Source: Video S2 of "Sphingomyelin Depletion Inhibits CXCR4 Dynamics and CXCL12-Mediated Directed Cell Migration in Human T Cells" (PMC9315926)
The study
The authors treat human T cells with bacterial sphingomyelinase (bSMase), an enzyme that converts membrane sphingomyelin into ceramide, and test how this affects the chemokine receptor CXCR4 and migration towards its ligand CXCL12.

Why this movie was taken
It shows bSMase-treated Jurkat cells (human leukaemia CD4+ T cell line; 0.5 U/mL, 60 min in the methods) in a fibronectin-coated Ibidi µ-Slide chemotaxis chamber. The CXCL12 source (50 nM in one reservoir) is at the top of the movie. Untreated cells are in a separate movie. Single panel, greyscale phase contrast, 10× objective, no fluorescent marker. Coloured dots and lines are tracks of selected cells, overlaid in Fiji; colours only distinguish tracks. The methods give one image every 2 min over 20 h; this file has 180 frames, played at 15 frames/s, and its real time span is not stated. No scale bar or clock.

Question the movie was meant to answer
How do bSMase-treated cells move in a CXCL12 gradient, and do their paths have any preferred direction?

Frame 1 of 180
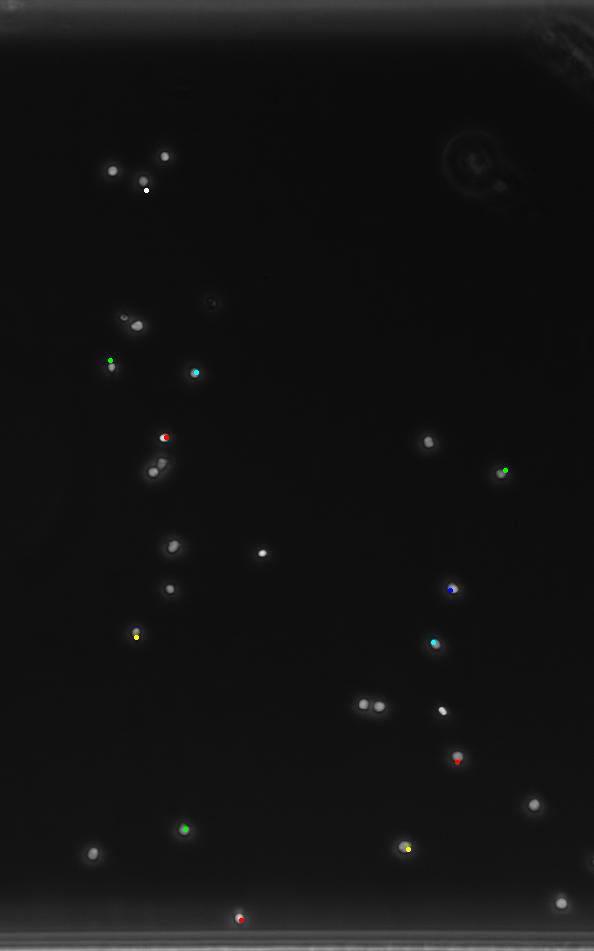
Jurkat T cells sit sparsely between two reservoirs on fibronectin, a ligand their integrins can grip, with the CXCL12 source beyond the upper edge. In T cells generally, CXCL12 binding to CXCR4 activates Gi proteins, which drive Rac and actin polymerisation at a leading edge while myosin contracts the rear. A cell steers when more receptors are engaged on its up-gradient side. CXCR4 works within a sphingomyelin-containing plasma membrane. bSMase cleaves outer-leaflet sphingomyelin, leaving ceramide in place, which could alter receptor clustering, signalling, or the actin cortex and adhesion. The movie therefore tests two separable abilities: whether treated cells can crawl, and whether they bias their crawling toward CXCL12.

At the start, most of the roughly two dozen cells are round or slightly oval, without an obvious leading edge or trailing uropod, so they appear weakly polarised; fine protrusions could escape detection at 10×. Several cells touch in pairs, which may be recent divisions or chance contacts. A few are small and very bright, probably compact, tightly rounded cells, perhaps stressed or dying. About a dozen cells carry track markers, still single points, so neither motility nor direction can be judged yet. The gradient itself is invisible, and its steepness here is assumed.

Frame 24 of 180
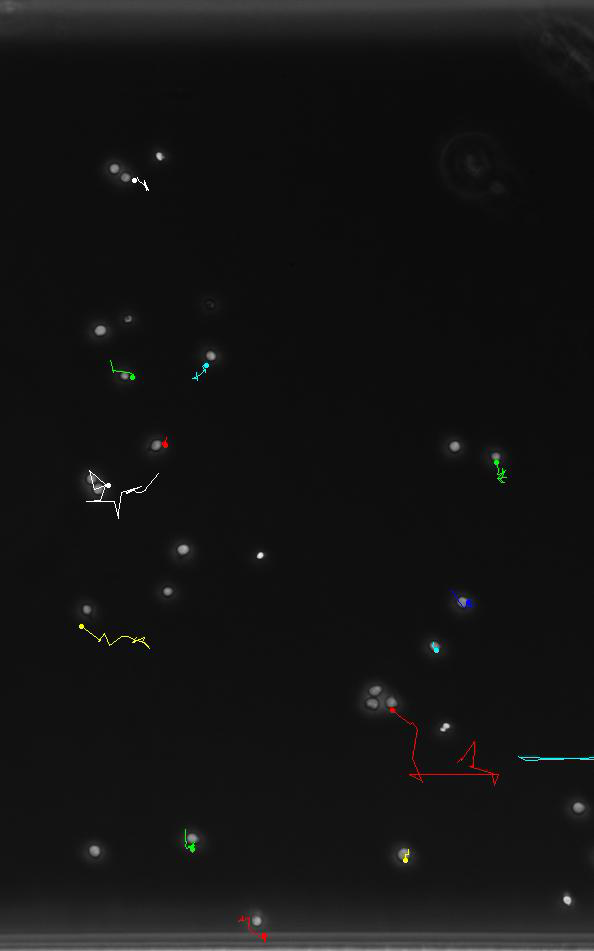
The treated cells can move, so bSMase has not abolished motility, but they do not yet share a direction. Some shift toward the CXCL12 source, others away, and the longest-travelling cells in the left half go mainly sideways. Paths turn often and many cells stay near their starting points, as expected if protrusions form but the CXCR4 signal is not setting a stable front. Ordinary random walking over a short interval would look the same.

The lower pair stays in contact while turning about each other, and a third cell joins it after moving partly up-gradient. Another pair travels sideways together, suggesting cell–cell adhesion persists. The third cell's earlier sideways shift is drawn as one straight leap, but the cell covers it in two successive frames, about three cell widths each. At 2 min per frame that is fast for crawling, so weak attachment and passive displacement may contribute. The straight track at the right edge follows no visible cell, so it is not evidence of migration.

One compact bright cell soon looks larger and greyer, so brightness alone was a poor sign of dying.

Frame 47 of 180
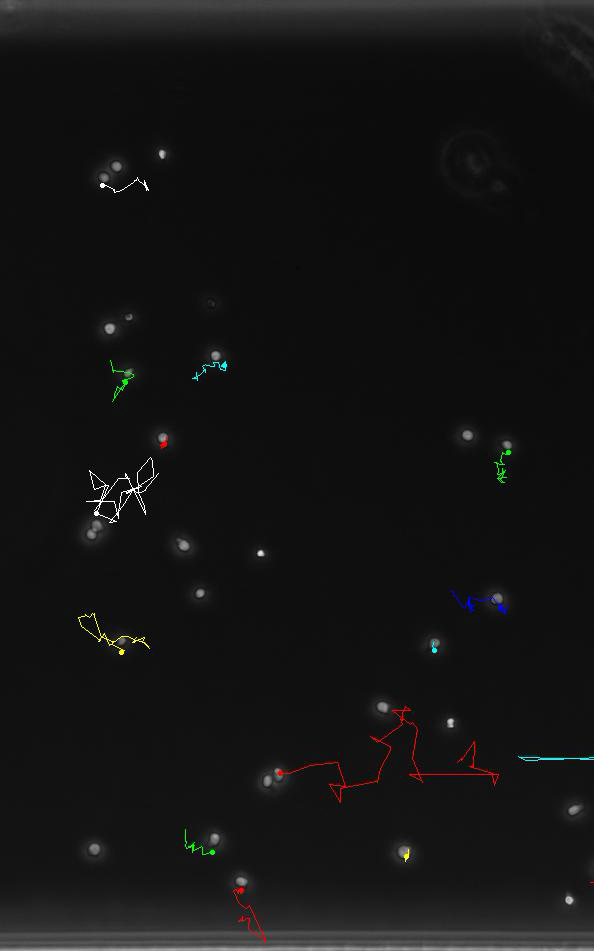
The treated cells keep crawling but still do not agree on a direction, and the most mobile ones reverse rather than persist. The sideways-travelling pair sweeps toward the CXCL12 source, meets a nearly stationary cell, then turns back and ends slightly farther from the source than it began. The single tracked cell below it likewise turns around and retraces its path. The cell near the lower reservoir does move up-gradient, but mostly early, then nearly stalls. Others drift sideways. Probably Rac-driven fronts form and collapse without CXCR4 input holding them toward the source; weak gradient sensing or a shallow gradient would look alike.

The trio splits: one cell stays while two leave together, sideways and down-gradient. If the track is right, the newcomer left with one of the original pair, so these contacts are exchangeable, which weakens the earlier idea of persistent adhesion. An untracked cell in the left half briefly becomes elongated, then pointed, while hardly moving, so changing shape does not by itself produce travel.

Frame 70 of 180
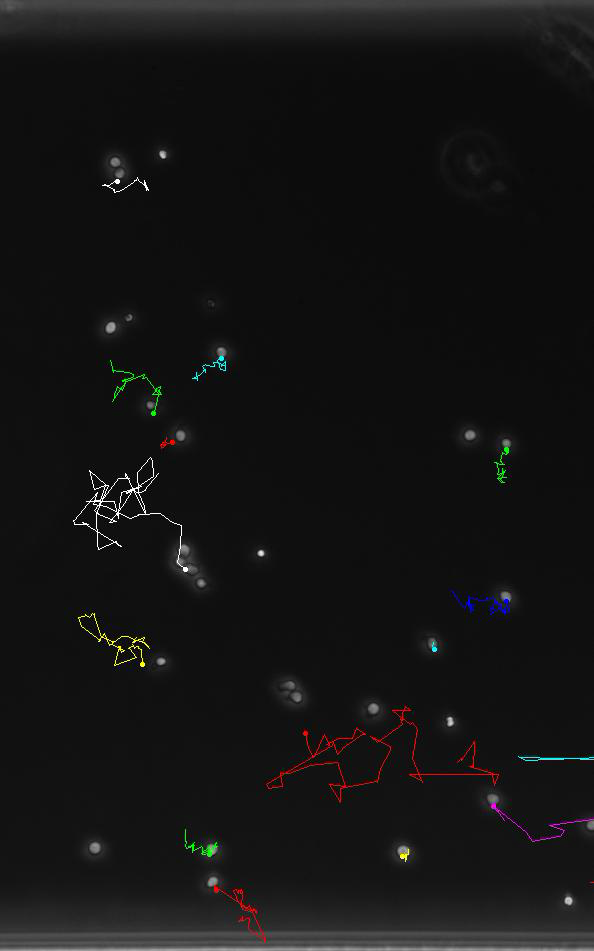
The treated cells still crawl without a shared heading, and cell contact now shapes their paths about as visibly as CXCL12 does. The pair that had left its stationary neighbour returns and lines up beside it. It then leaves again, turning first down-gradient and then toward the source, so even its net up-gradient gain comes through reversals. The sideways-travelling pair zigzags, then heads down-gradient and joins two formerly separate cells in a cluster of about four. Both pairs stay together throughout, so some contacts are durable after all, although others exchange. Adhesion molecules could hold them, but 10× phase contrast cannot show this.

The cell by the lower reservoir slips back, then moves mainly sideways, extending its earlier stall. Another cell travels in from the side edge, largely across the gradient, while several barely move. Polarity is therefore probably transient and poorly aligned with CXCR4 signalling, though without the untreated cells this cannot be attributed to bSMase.

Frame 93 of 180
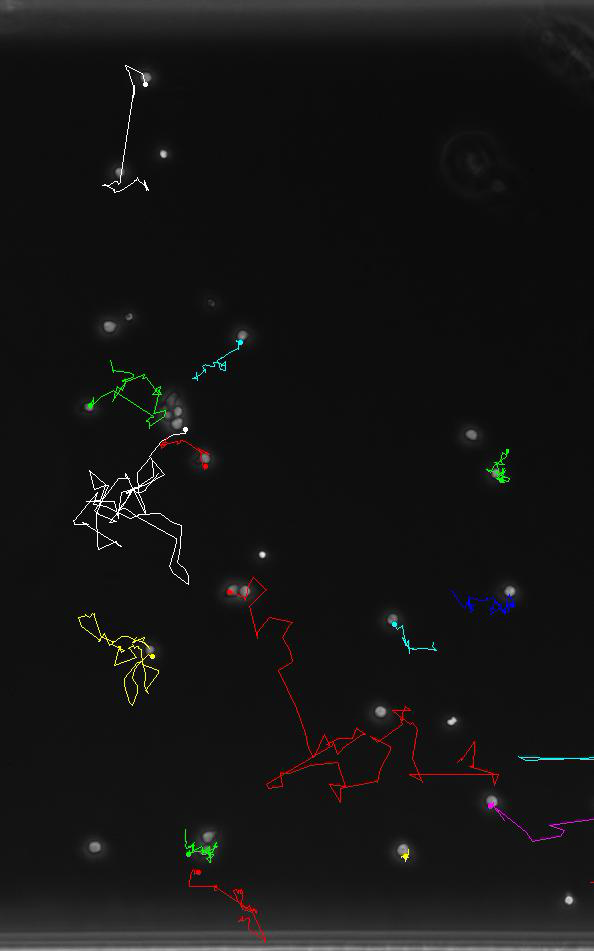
Up-gradient movement is now clearer, mainly among cells in contact. The sideways-travelling pair and its partners tighten into a cluster of four or five that first drifts sideways, then moves as a unit well toward the CXCL12 source. The other pair makes its longest run that way too, before slowing and turning sideways. In other work, lymphocyte clusters followed chemokine gradients in ways single cells did not (PMC4930173), perhaps because contact confines protrusions to the outer edge. That could apply here, but so few independent runs could also align by chance.

Nearest the source, one cell leaves its partner and moves up-gradient in several bursts, then turns aside; the long straight track segment marks the track switching from the partner to this cell, not one leap.

Near the lower reservoir, the stalled cell crosses sideways, then comes to rest against its long-stationary neighbour. Elsewhere one cell retreats down-gradient, another loops back, and several barely move, which argues against bulk flow carrying everything. Some gradient sensing may therefore survive bSMase, making my earlier reading of poor alignment with CXCR4 signalling less secure.

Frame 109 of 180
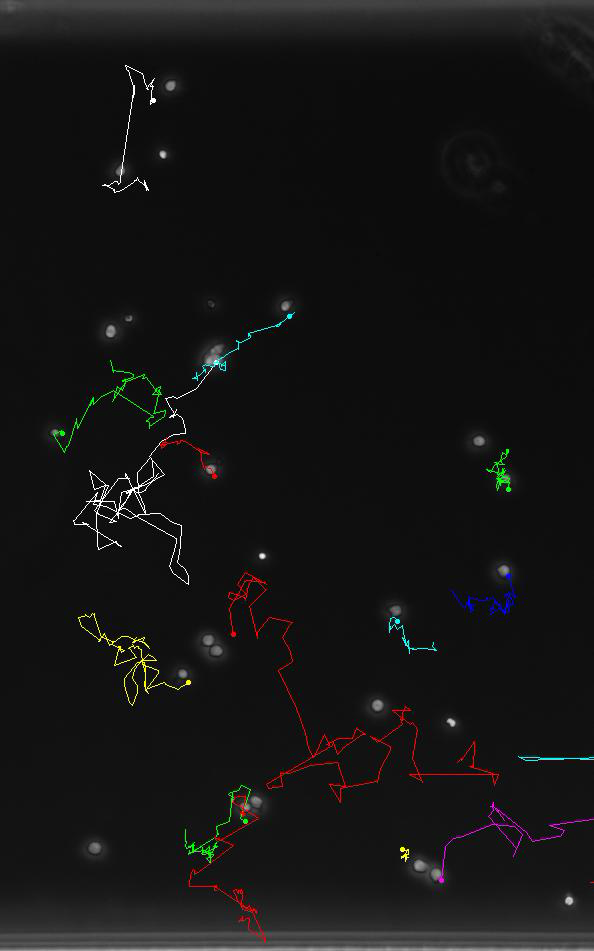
The treated cells still show no common heading. My suggestion that contact favours up-gradient movement now looks weaker: the pair that had climbed farthest loops near its high point, then retreats together down-gradient. Meanwhile, a lone cell beyond the cluster makes one of the straightest runs so far, obliquely toward the CXCL12 source. The cluster lingers, then late in the interval also moves obliquely up-gradient. Its move is opposite to the pair's retreat, so a single bulk flow cannot explain both.

Contact may instead mobilise cells. Near the lower reservoir, the long-stalled cell and the neighbour already touching it set off together up-gradient, at first quickly, then stop and slip back slightly. Another nearly stationary cell shifts down-gradient when a migrating cell reaches it and passes to its lower side. Pulling by the partner or renewed protrusion could explain either case.

Other single cells drift sideways and away from the source. The treated cells thus keep crawling and can hold a front for a while, but CXCR4 steering, if present, is inconsistent.

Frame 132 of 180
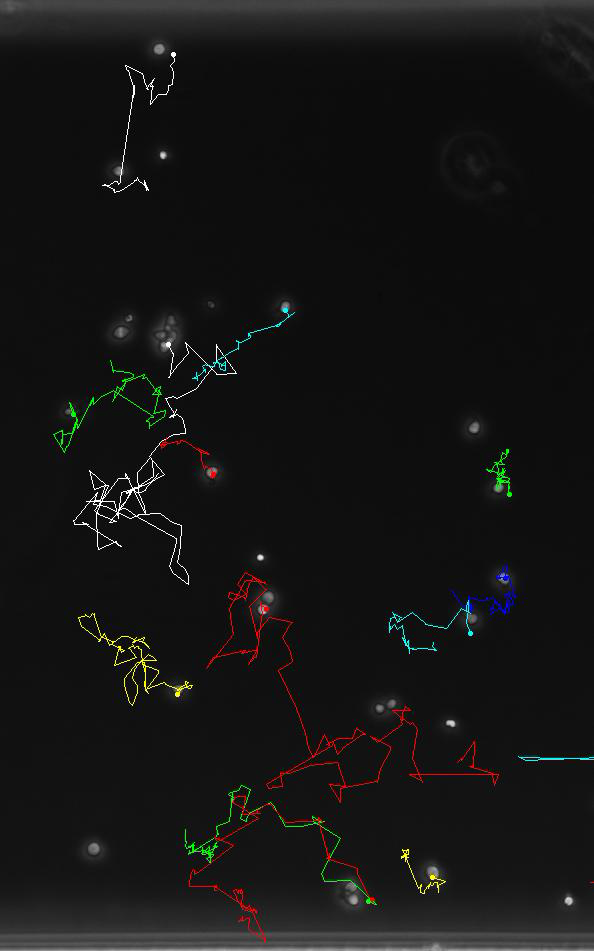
One treated cell divides: a nearly stationary, fully round cell below centre pinches in the middle, then is replaced one frame later by two smaller cells lying side by side. This fits cytokinesis, so bSMase did not block this division. The daughters stay adjacent, supporting the early idea that some pairs are sisters rather than chance contacts. A second large cell, beside the cluster, ends the interval with a band across its middle, probably aligned chromosomes before its own division.

Contact still accompanies mobility, but not steering. The pair near the lower reservoir, whose partner had been long stalled, makes its longest trip yet, sideways and down-gradient, erasing its climb. The other pair reverses its retreat and returns near its high point, while the cluster drifts mainly sideways and loosens.

Single cells disagree too. The cell nearest the CXCL12 source moves closer, but another leaves its partner and reaches the lower edge, and a third runs across the gradient beside a neighbour, then turns away. The earlier straight runner stalls. Fronts probably form and collapse with little lasting CXCR4 bias, though weak sensing remains possible.

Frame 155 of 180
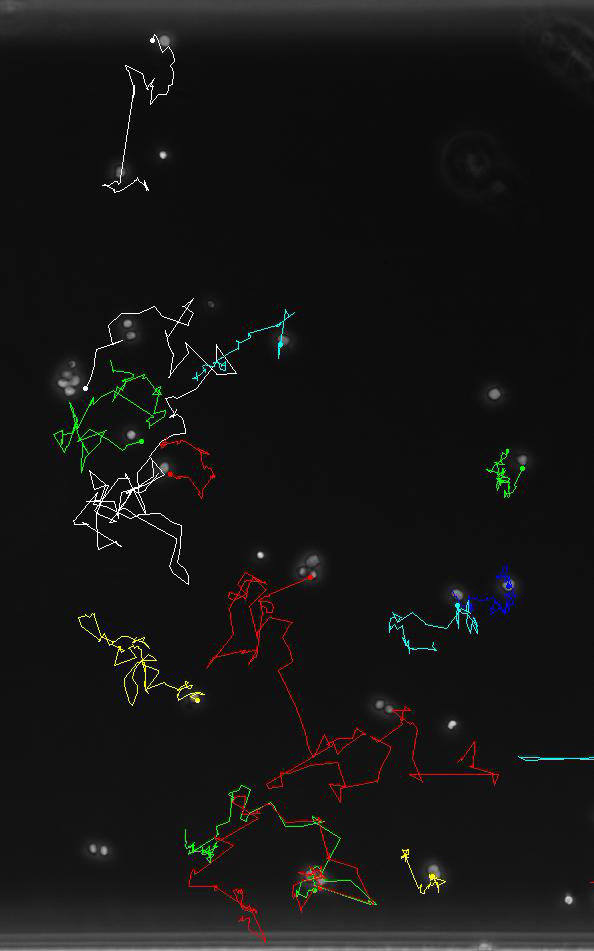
The treated cells keep crawling and dividing, still without holding a course toward CXCL12. Three more divide: the banded cell beside the cluster, the long-stationary cell near the lower left corner, and one member of the central pair. That last cell is replaced by two small daughters just as its group shifts abruptly sideways and slightly up-gradient, so dividing cells need not sit still.

The large cluster briefly moves up-gradient, turns sideways and merges with the new daughters and a small dim cell. It then continues sideways and down-gradient, carrying the small cell with it but leaving a pair near the meeting point. Contact can therefore drag a passive neighbour, yet does not carry every cell along; membership may have been exchanged. This favours pulling over renewed protrusion for at least some contact-linked moves.

Single cells disagree as before. Two below the cluster cross the gradient in opposite directions, and the earlier straight runner retreats. Several on the right gain modestly up-gradient. The pair near the lower reservoir shifts back sideways, then lingers. Probably CXCR4 input, if intact, does not stabilise one front for long, though a weak gradient remains possible.

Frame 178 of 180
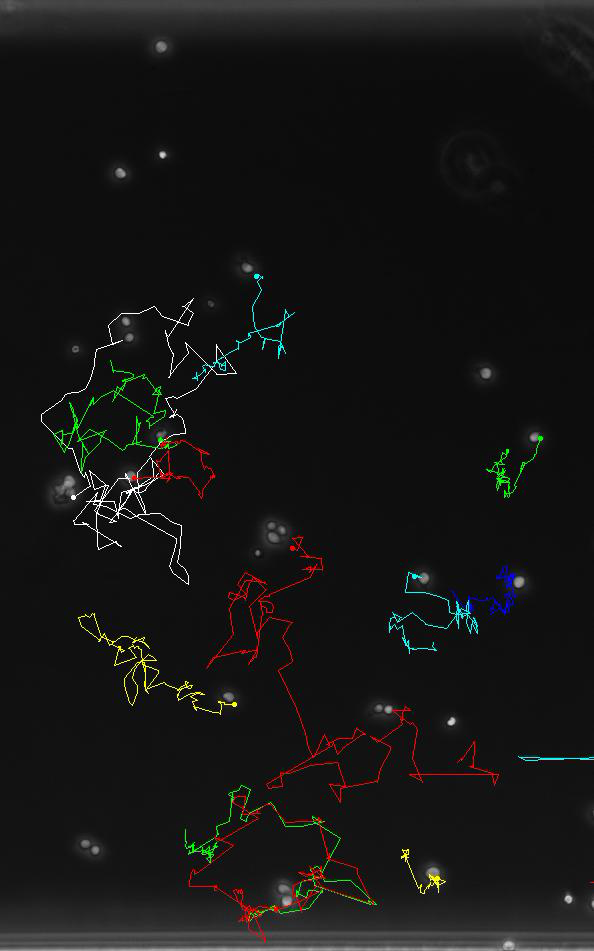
The treated cells end the movie as they have behaved throughout: motile, but without a sustained course toward CXCL12. The large cluster continues its down-gradient run into territory it has crossed before, then lingers. Early in that run it drops the small dim cell it had been carrying, which then hardly moves, so this cell was probably a passenger. The pair near the lower reservoir also shifts sideways and slightly down-gradient, then stalls.

Other cells do the opposite. The straight runner's retreat proves temporary: it turns, makes a quick up-gradient run, then stops. Several cells on the right gain modestly again. The central group, still one large cell with the two small daughters, moves obliquely toward the source. Beside it, a compact cell that had been bright since the start dims and shrinks without travelling; it may be dying or lifting out of focus. Near the large cluster's path, two single cells stay close while shifting mainly sideways.

Fronts thus seem able to form and briefly persist, but probably without CXCR4 signalling holding them up-gradient. These modest gains leave room for weak sensing; only pooled tracks and the untreated movie can show whether bSMase reduced it.

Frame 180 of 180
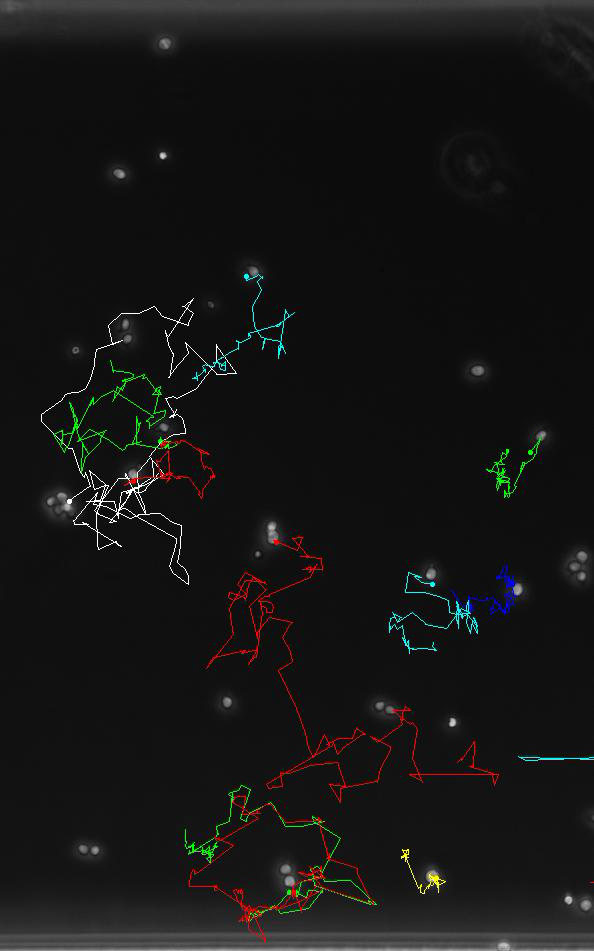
The treated cells show no new directional response in these last two steps. They mostly jostle within existing contacts. The pair near the lower reservoir makes a short step toward the CXCL12 source, reversing part of its recent retreat, while the large cluster rearranges almost in place. The central group, one large cell and two small daughters, lines up as a column of three, so the sisters and their partner remain attached after division. The faded compact cell still lies beside them. Another small cluster enters from the right edge, moving across the gradient, so grouped cells remain mobile without climbing it. One single cell loses its track but is still there, so that track's end is not a death.

Overall, bSMase leaves these Jurkat cells able to crawl, stick together and divide, but their paths wander and reverse. Ceramide formation may have weakened CXCR4 steering; a shallow gradient or naturally poor Jurkat chemotaxis would look similar without the untreated movie.

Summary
T cells crawl by coupling actin-driven protrusion to adhesion and rear contraction. CXCR4 can bias this machinery toward CXCL12, and bSMase changes the membrane around that receptor. At 2 min per frame the file would span about 6 h; the interval is unconfirmed, but one division taking about five frames from a visible chromosome band to two cells fits it.

The treated Jurkat cells begin mostly round. By frame 47 (about 1.5 h), several have wandered and reversed while others have barely moved. Around frames 70–93 (2.3–3.1 h), a cluster and a pair climb toward the source, the strongest hint of steering. By frame 109 (3.6 h), the pair has turned back. Between frames 109 and 155 (3.6–5.1 h), four cells divide, three nearly stationary and one in a moving pair. By frame 180 (6 h), the large cluster lies down-gradient of its start, while several single cells have gained modestly. The cells probably form fronts that CXCR4 does not hold on course. Since cells stay roundish and some are dragged by clusters, passive displacement may contribute to some steps.

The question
Treated cells follow tortuous, frequently reversing paths with no obvious shared direction. Of thirteen cells tracked from frame 1, about six finish closer to CXCL12, six farther away, and one mainly sideways. Frames 47, 109, 155 and 180 show this best; the climb by frame 93 is the main counterexample. The untreated movie differs: eleven of twelve tracked cells end closer to CXCL12, some on nearly straight runs, and none ends clearly farther.

This supports lost steering after bSMase, but does not prove it: each condition is one movie, tracks are few and selected, some treated tracks share a group, one switches cells, and the right-edge track follows no cell. The untreated cells start crowded near the opposite reservoir, and the gradient is unseen. In other work, bSMase-treated T cells polarised poorly on fibronectin, did not gather CXCR4 at a leading edge, and circled rather than migrated in CXCL12 (PMC2757718). Jurkat chemotaxis also weakens on dense fibronectin or at high CXCL12 (PMC7231302).

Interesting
1. Pairs and clusters travel and turn together; the lower pair's tracks nearly coincide from frame 109 to 180. Untreated cells also form pairs lasting most of their movie, so ceramide is not needed for this; sister cells may simply stay attached. Whether bSMase prolongs contact is unknown. Compare contact lifetimes in both conditions and block LFA-1 or ICAM-1.

2. Three of the four dividing cells had travelled little beforehand, but the fourth divided within a pair that was moving, so a link between approaching mitosis and low motility is weak. Untreated cells divide too. Track cell-cycle reporters and chromatin in treated and untreated cells.

3. Three of four neighbouring single cells on the right gain up-gradient between frames 109 and 180, while a compact cell below them stays put, arguing against stage drift. Sphingomyelin recovery could be restoring CXCR4 steering, but chance or local flow is equally plausible; confidence is low. Measure surface sphingomyelin with a binding probe over time, and compare early with late bias with and without CXCR4 blockade or a gradient.

